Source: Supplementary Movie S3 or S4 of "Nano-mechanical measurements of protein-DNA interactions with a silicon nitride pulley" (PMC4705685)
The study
The authors build an in vitro, cell-free device. One λ phage DNA molecule (48.5 kb) is tethered by one end to the outside of a square glass capillary and by the other to a 1 µm magnetic bead. A magnet stretches the DNA sideways at about 1 pN, and a 55 nm thick silicon nitride blade is brought against it.

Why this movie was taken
It appears to be one of two videos illustrating the scanning process. It is a single-panel transmitted-light view with no fluorescence; the DNA is not labelled, so the bead's position is the readout. The blade is held fixed, while a piezo stage moves the capillary along the y-axis, typically 12–14 µm at 1 µm/s, with forward and reverse scans. The frames carry no labels, clock or scale bar; frame interval and pixel size are not given. Whether a DNA-binding protein was added is not stated.

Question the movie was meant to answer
How does the bead's position change, relative to the other structures in view, as the capillary is moved?

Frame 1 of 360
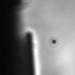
The system is one λ DNA molecule working as a rope over a nanoscale pulley, with no cells and no metabolism. One end of the DNA is fixed to the capillary wall, and the other holds a magnetic bead that the magnet pulls with about 1 pN. From known polymer physics, that force should straighten 48.5 kb (about 16.5 µm of contour) to roughly 85% of its length while leaving the double helix intact. If the DNA is bent over the blade, moving the capillary should lengthen or shorten the segment between anchor and blade, so the bead is drawn in or let out as DNA slides across the edge. A bound protein reaching the edge could resist that sliding until it is displaced or the blade passes it, but nothing here says a protein is present.

At the start, the bead sits alone in open fluid, several bead diameters from the sharp, bright-rimmed finger that is probably the blade; the blurred dark mass behind it is probably the capillary. Their relative motion should test these identities. The bead's stand-off fits a tether under magnetic pull, but the DNA is invisible, so one frame cannot show whether it is attached, taut or already touching the blade.

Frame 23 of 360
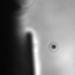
The DNA is carrying the bead along with its anchor, with no sign yet that it is running over the blade. The bright-rimmed finger stays put while the blurred dark mass behind it shifts by about the same distance as the bead, in the same direction. This supports the earlier identities: fixed blade, moving capillary.

The bead travels fairly steadily along the blade's flank, by a little over its own diameter, while its distance from the flank hardly changes. A loose bead should instead drift toward the magnet, so this suggests an intact tether under nearly constant tension. At the usual 1 µm/s, drag on such a bead would be only about 0.01 pN, too weak to make it lag noticeably against a 1 pN pull.

DNA caught on a fixed edge would probably hold the bead back or draw it inward. Here the double helix is probably sweeping past the blade at another depth, or is not yet bent by it.

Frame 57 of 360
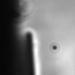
The DNA has probably met the blade, so the bead no longer follows its anchor. The capillary keeps moving past the fixed blade tip by well over a bead diameter, but the bead advances only a fraction of that and then stays almost level. Since the magnet still pulls sideways, this is what a taut double helix would do once the edge becomes its pivot: the segment from edge to bead hangs along the pull, wherever the anchor goes.

The bead also creeps slightly away from the blade, by about a quarter of its diameter. That fits DNA sliding outward over the edge as the anchor nears its closest point to the pivot, shortening the segment behind it. If so, further travel past that point should draw the bead back in.

The outward creep is small, so DNA pinned to the edge, or a bead snagged elsewhere, is not yet excluded. No abrupt jump suggests an obstacle such as a bound protein.

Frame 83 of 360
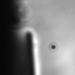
The DNA is now probably being drawn back over the blade edge, shortening its free end and reeling the bead in. The wide-field movie of the same scan carries a scale bar and clock, so the bead's image is about 1.6 µm wide, larger than the 1 µm bead itself, and frames are 0.1 s apart. The capillary moves on by about 1.5 image widths (2.4 µm). The bead holds its distance at first, then moves steadily toward the blade by about a third of its width (0.6 µm, roughly 2 kb of DNA). This is the return predicted after the anchor passed its closest point to the pivot. It strengthens the pulley reading and weakens both a pinned tether and a snagged bead.

The smaller inward step is expected, because just past closest approach the anchor still moves mostly across the segment behind the edge.

The bead's slight shift back toward the blade tip belongs to the same movement: the free segment shortens along its own oblique line, and the bead wanders off that line by less than 0.1 µm. That is steadier than the roughly 0.2 µm expected at 1 pN, so the tension may be higher, or the recording may smooth out the jitter. The bead's diffraction rings also tighten, so its height has perhaps changed. The smooth approach shows no stall or jump suggesting a bound protein at the edge.

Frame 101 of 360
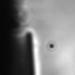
The DNA is still being drawn back over the edge, and more quickly for the same anchor travel: the capillary moves on by about one bead-image width (1.6 µm) while the bead comes in by about half of one (0.8 µm). This is pulley geometry, because the segment behind the edge lies more obliquely with each step, so more of the anchor's travel goes into lengthening it. At 85% extension, roughly 2.7 kb of double helix has probably slid across, nearly 5 kb since reeling-in began. The piezo stage does that work against the nearly constant magnetic pull.

The bead heads roughly for the blade tip, partly against the capillary's direction. DNA bent over an edge near the tip explains this; a tether simply following its anchor does not. Its steady approach shows no visible stall from a bound obstacle.

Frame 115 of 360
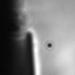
The DNA keeps sliding back over the blade edge, with the moving anchor taking up length from the bead's side. The capillary travels a little less than one bead-image width (1.35 µm) while the bead comes in by about half of one (0.9 µm), without a visible stall. The bead now gains roughly 0.65 of the anchor's travel, clearly more than before. In a simple pulley, that ratio would put the segment behind the edge about 40° off its shortest path.

As this angle grows, the double helix should press harder on the edge. The magnet already pulls about 26° off the capillary's normal, so the total bend is probably near 65° and the load around 1 pN at 1 pN tension. Sliding stays smooth under this rising load, with no detectable bound obstacle. Since reeling-in began, about 8 kb has probably crossed the edge.

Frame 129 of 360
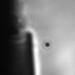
The DNA is still being reeled over the blade edge, and a growing share of the anchor's travel goes into shortening the bead's free end. The capillary moves about 0.8 bead-image width (1.3 µm) while the bead comes in by just over half of one (0.9 µm). That ratio near 0.7 would put the segment behind the edge about 43–45° off its shortest path, though the capillary's blur makes it approximate. Another 3 kb or so has probably crossed, roughly 11 kb since reeling-in began.

The bead neither halts nor leaps, so no bound protein visibly catches on the edge. Smooth sliding here says little about friction, however: the stage drives this inward stroke, so friction would mainly raise the tension behind the edge. A different bead path on the reverse scan would be a better test.

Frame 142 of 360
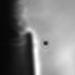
The DNA is still being hauled back over the blade, and the bead's direction now points to where it probably bends. The bead comes in by about half its image width (0.9 µm) along a line that passes within about 1 µm of the blade tip. A pulley predicts this: under a fixed magnetic pull, the free segment keeps its angle and only gets shorter, so the bead retraces its own tether toward the contact point. If the DNA were slipping along the blade, the bead should step sideways, and it stays within about 0.1 µm of its line.

The capillary advances about 0.75 image width (1.2 µm), so the bead gains roughly 0.7 of the anchor's travel. The segment behind the edge is therefore probably near 46° off its shortest path. About another 3 kb has probably crossed, for a total near 14 kb. The inward motion shows no lasting stall that would suggest a bound protein catching on the edge.

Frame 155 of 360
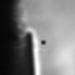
The DNA is still being pulled back across the blade edge, so the bead's free tether keeps shortening at a slightly rising rate. The bead comes in by about 0.6 of its image width (1.0 µm) while the capillary advances roughly 0.8 (1.25 µm), so the segment behind the edge probably lies near 50–55° off its shortest path. About 3.4 kb more has probably crossed, bringing the total to around 17 kb. The bead advances without a visible stall or jump, so again nothing suggests a bound protein catching on the edge.

The bead keeps to the same straight line within about 0.1 µm, so the double helix is probably not slipping along the edge. The bead is now less than one image width from the flank's bright rim, so if it lies at the blade's depth, contact could soon block further reeling; otherwise the stage must reverse to let it out.

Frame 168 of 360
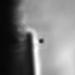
The DNA is still being drawn back over the blade edge, and the bead's nearness to the blade has not yet hindered it. The bead comes in smoothly by about 0.6 of its image width (1.0 µm) while the capillary advances about 0.8 (1.25 µm), so the share of anchor travel taken from the free tether rises to about 0.8. Roughly 3.5 kb more has probably crossed, about 21 kb in all, with no visible stall or jump that would suggest a bound protein at the edge. At 0.1 s per frame the helix is passing the edge at nearly 3 kb per second.

The bead still follows its straight line, as expected for an unchanged bend point.

The bead's image now almost meets the bright rim, and its rings overlap it, but the rim is largely a diffraction fringe. A collision should slow or deflect the bead while the capillary keeps going; neither is visible. Its core looks broader, probably from overlap with the fringe.

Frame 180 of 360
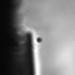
The DNA is still sliding back over the blade edge under the stage's pull, and the bead advances without visible hindrance. It comes in by about 0.6 of its image width (1.0 µm) while the capillary advances roughly 0.7 (1.1 µm). The ratio is now near 0.85, so the segment behind the edge probably lies about 55–60° off its shortest path. More than 3 kb more has probably crossed, for a total near 24 kb, about half the molecule.

The bead's dark image now cuts into the bright rim, yet it neither slows nor deflects. This supports the view that the rim is mostly a diffraction fringe, with the blade's dark edge still about one image width away. My earlier concern about imminent contact with the rim was therefore premature. The bead's line still points close to the blade tip, where the double helix probably bends.

The bead's core looks broader and lopsided, most likely from overlap with the fringe. No stall or jump suggests a bound protein, and the stage has not visibly reversed.

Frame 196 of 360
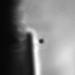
The stage has reversed, and the magnet is now pulling DNA back out over the blade edge. The capillary turns sharply about one frame into this interval and retraces by about 0.7 bead-image width (1.2 µm). The bead turns with it, within about 0.05 s, and moves out smoothly by about 0.6 of a width (1.0 µm), away from the blade tip and back along its inward path. Roughly 3.3 kb has probably returned to the free segment, so the reeled-in total peaked near 24 kb.

The exit ratio, near 0.83, resembles that of the last inward steps, as expected if the pivot and the angle behind it are unchanged.

This stroke also tests friction. Only the magnet's pull of about 1 pN can draw the double helix outward, so strong friction or a bead stuck to the blade would leave the bead lagging after the turn, while the segment behind the edge first slackened. The lag is too short to resolve, so for a DNA spring this soft at 1 pN friction is probably below about 0.1 pN; a higher tension would loosen that limit. Nothing suggests a bound protein catching. The bead's core sharpens slightly as it moves back out across the blade's bright fringe, so its earlier broadening was probably overlap.

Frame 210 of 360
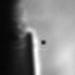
The magnet is still drawing DNA back out over the blade edge as the returning anchor gives up length. The capillary retraces about another 0.75 bead-image width (1.2 µm), and the bead moves out smoothly by about 0.6 of one (1.0 µm), on a line that leads back close to the blade tip. The double helix has probably kept the same bend point. The ratio, near 0.85, suggests that the segment behind the edge remains steeply angled.

Roughly 3.5 kb more has returned, about 7 kb since the reversal, leaving perhaps 17 kb of the reeled-in DNA still behind the edge.

The steady outward creep, with no hold followed by a catch-up jump, again argues against sticking or a bound protein catching. It cannot exclude weak friction, which would leave only a small constant lag between the inward and outward paths. The bead's core looks tighter and its rings clearer, mainly from leaving the blade's fringe.

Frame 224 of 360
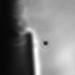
The magnet is still drawing DNA back out over the blade edge as fast as the returning anchor gives up length. The capillary retraces about 0.8 bead-image width (1.25 µm), and the bead moves out steadily by about 0.6 of one (0.95 µm). That ratio, near 0.75, is slightly lower than in the last step and resembles the inward stroke at a similar extension. Perhaps 3.3 kb more has returned, about 10 kb since the reversal, leaving around 14 kb of the reeled-in DNA still behind the edge.

The bead's latest step runs slightly more squarely away from the blade, but the sideways difference is only about 0.1 µm, within its jitter about the line, so the double helix need not have slipped along the edge. Again, no hold-and-jump suggests a bound protein catching.

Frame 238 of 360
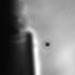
The magnet keeps drawing DNA out over the blade edge as the anchor returns, and the lengths now allow a check on the pulley model. The bead moves out steadily by just over half its image width (0.9 µm) while the capillary retraces roughly 0.75 (1.2 µm), a ratio near 0.7. About 3 kb more has probably returned, leaving around 11 kb of the reeled-in DNA behind the edge.

The bead stands about 7.5 µm from the tip, so at 85% extension the free segment would hold near 25 kb. The other 24 kb or so would lie behind the edge, against about 13 kb at closest approach. Those lengths would put the rear segment near 57° off its shortest path, for a ratio around 0.85, more than is seen. The pulley form holds, but the lengths do not match exactly; a bend point 1–2 µm nearer the bead than the visible tip, together with a tension above 1 pN, would close the gap, and unseen depth also matters.

The bead's line still traces back close to the tip. No hold-and-jump suggests a caught protein.

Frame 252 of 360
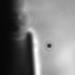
The magnet is still drawing DNA out over the blade edge as the anchor returns. The bead moves out steadily by just over half its image width (0.9 µm) while the capillary retraces roughly 0.8 (1.3 µm), so another 3 kb has probably crossed. About 8 kb of the reeled-in DNA remains behind the edge.

The line from blade tip to bead lengthens but barely changes angle, as expected if a fixed magnetic pull sets the direction of the free segment and the double helix keeps bending at the same point. The bead also moves partly against the capillary's direction, which a tether simply following its anchor would not do.

The ratio has eased to just under 0.7. It has fallen a little with each outward step, as a pulley predicts when the rear segment straightens toward its shortest path.

At 1 pN, this step corresponds to roughly 200 times the thermal energy, so it is a driven slide rather than diffusion. No hold-and-jump suggests a caught protein.

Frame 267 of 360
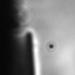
The magnet is still drawing DNA out over the blade edge, but the outward slide keeps slowing relative to the anchor, as a pulley predicts. The bead moves out steadily by about half its image width (0.8 µm) while the capillary retraces roughly 0.85 (1.4 µm), so the ratio has dropped to near 0.6. That puts the segment behind the edge around 36° off its shortest path.

About 2.8 kb more has probably returned, leaving about 5 kb of the reeled-in DNA behind the edge. The inward stroke gave a similar ratio at about this length, so the double helix seems to slide reversibly. The capillary's blur still limits how finely one interval can be read.

The bead stays on its line within about 0.1 µm, so its bend point need not have moved, and no hold-and-jump suggests a caught protein.

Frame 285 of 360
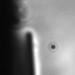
The magnet is still drawing DNA out over the blade edge, but each step of the anchor now frees less of it, because the segment behind the edge is straightening toward its shortest path. The capillary retraces about one bead-image width (1.5 µm) while the bead moves out steadily by just under half of one (0.8 µm). The ratio has fallen again, to about 0.5, which would put the rear segment near 30° off that path. The inward stroke gave about 0.5 at a similar extension, so the continuing fall supports reversible sliding over a fixed pivot.

About 2.7 kb more has probably returned, leaving 2–2.5 kb of the reeled-in DNA behind the edge. If the pulley holds, the bead should soon almost stop moving outward.

The bead stays on its line. Its rings tighten, much as they did at the same anchor position on the way in, so any height change is probably reversible. No hold-and-jump suggests a caught protein.

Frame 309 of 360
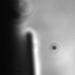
The anchor is probably close to its shortest path to the blade, so the magnet can draw out only a little more DNA per step. The capillary retraces about 1.4 bead-image widths (2.3 µm), yet the bead moves out by only about a third of one (0.5 µm). The ratio has fallen to around 0.25, putting the segment behind the edge near 15° off that path. The near-stop I predicted is arriving, by gradual slowing rather than an abrupt halt. Friction or a caught protein could also hold the bead back, but the progressive fall in ratio favours geometry.

Nearly 2 kb more has returned, leaving less than about 0.5 kb of the reeled-in DNA behind the edge. The bead's rings spread and its core shrinks, roughly opposite to the change as reeling-in began, so a reversible height change is possible.

If the scan retraces its start, the double helix should soon leave the edge, and the bead should again travel with the capillary.

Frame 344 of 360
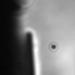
The anchor has probably passed its shortest path to the blade, so the DNA segment behind the edge is lengthening again and starting to reel the bead back in. The capillary retraces steadily by roughly two bead-image widths (3.2 µm). For about half of that the bead barely moves, as expected near closest approach; then it comes in by about 0.3 of its width (0.5 µm, near 1.7 kb), mirroring its outward creep on the forward scan.

That late step runs along the same line toward the blade tip, and the capillary outruns it. It is sustained over many frames and several times larger than the bead's jitter, so it is a real reeling-in rather than thermal wander. This suggests that the double helix is still bent over the edge, so the release I predicted has not clearly occurred, although the anchor is just back at the position where the bead stopped following on the forward scan.

The gentle turn, without a jump, gives no sign of a caught protein.

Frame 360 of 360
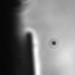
The DNA has probably come off the blade edge, so the bead is again tied only to its anchor and travels with it. The capillary and the bead both move by about 0.9 bead-image width (1.4–1.5 µm) in the same direction. The bead runs nearly parallel to the flank instead of toward the tip, as in the opening frames but in reverse. A DNA strand still bent at a fixed point would have drawn it inward.

Traced back, the bead's departure from its old line begins at about frame 342, when the anchor stood within about 0.1 µm of where the bead stopped following it on the forward scan, near frame 26. Contact and release at the same anchor position are what a fixed pivot predicts, and they make slipping of the bend along the edge unlikely.

The magnet pulls obliquely, so the anchor must go somewhat past its closest point before the two segments line up and the bend vanishes. That explains both the small inward step before release and the lack of a snap, since tension barely changes as a straightening rope leaves its pulley.

The cycle looks largely reversible, and no visible stall reveals a bound protein, though brief or small ones could be missed.

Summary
In this cell-free system, one λ DNA molecule acts as a rope between a moving anchor and a magnetically pulled bead. The DNA is unlabelled, so its path is inferred. This view has no clock or scale bar, but a wide-field movie of the same scan has both: frames are 0.1 s apart, the bead's image is about 1.6 µm wide and the capillary moves at about 0.9 µm/s. In frames 1–26 the bead travels with the capillary, which suggests a taut tether not yet bent by the blade. From about frame 26 the bead stops following and creeps outward, probably because the DNA has met the edge. From about frame 65 to 181, the anchor draws DNA back over the edge and reels the bead in by about 7 µm, roughly 24 kb at 85% extension. The stage reverses at frame 181, and the magnet then pulls the DNA out again. Outward travel slows progressively and stops near frame 318, as expected at the anchor's closest approach. After a short inward step the bead again moves with the capillary from about frame 342, probably released.

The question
The movie answers this clearly in kind and, with the borrowed scale, largely in amount. The bead first moves with the capillary (1–26), then separates from it and nearly halts (to about 65). It next moves along one straight line toward the fixed blade tip, partly against the capillary's direction (to 181). After the reversal it retraces this line, turns briefly inward (about 320–342) and rejoins the capillary's motion (to 360). The bead's gain per unit of capillary travel rises smoothly from zero to about 0.85 and falls back through zero on the return, as a pulley predicts. Contact and release are inferred, but both fall at the same capillary position within about 0.1 µm. Ratios are good to about 0.05, because the capillary is blurred.

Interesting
First, DNA sliding is nearly reversible. At matching capillary positions the inward and outward bead positions agree within about 0.15 µm, and the bead turns within about 0.05 s of the capillary. Friction on the nitride is therefore probably below about 0.1 pN if the tension is near 1 pN; I am moderately sure. Repeated scans at several speeds, salts and forces could measure it.

Second, only part of the molecule seems to be scanned. The bead's distance from the tip suggests that the edge swept from about 36 to 11 kb from the bead end, uncertain by several kb. No stall longer than roughly half a second appears there, but a protein outside that window, or weakly bound, would be missed. Placing a known roadblock, such as catalytically dead EcoRI, which blocks RNA polymerase in other work [PMC5499547], at mapped sites would test it.

Third, the tension may be higher than the nominal 1 pN. The bead wanders sideways by only about 0.05–0.08 µm, against the roughly 0.1–0.2 µm expected over these tether lengths, and the segment lengths fit a tether more stretched than 85%. I am fairly unsure, because exposure, video compression and the unseen depth of the bend point could all contribute. Measuring the bead's wander on the unbent tether with short exposures would settle it.

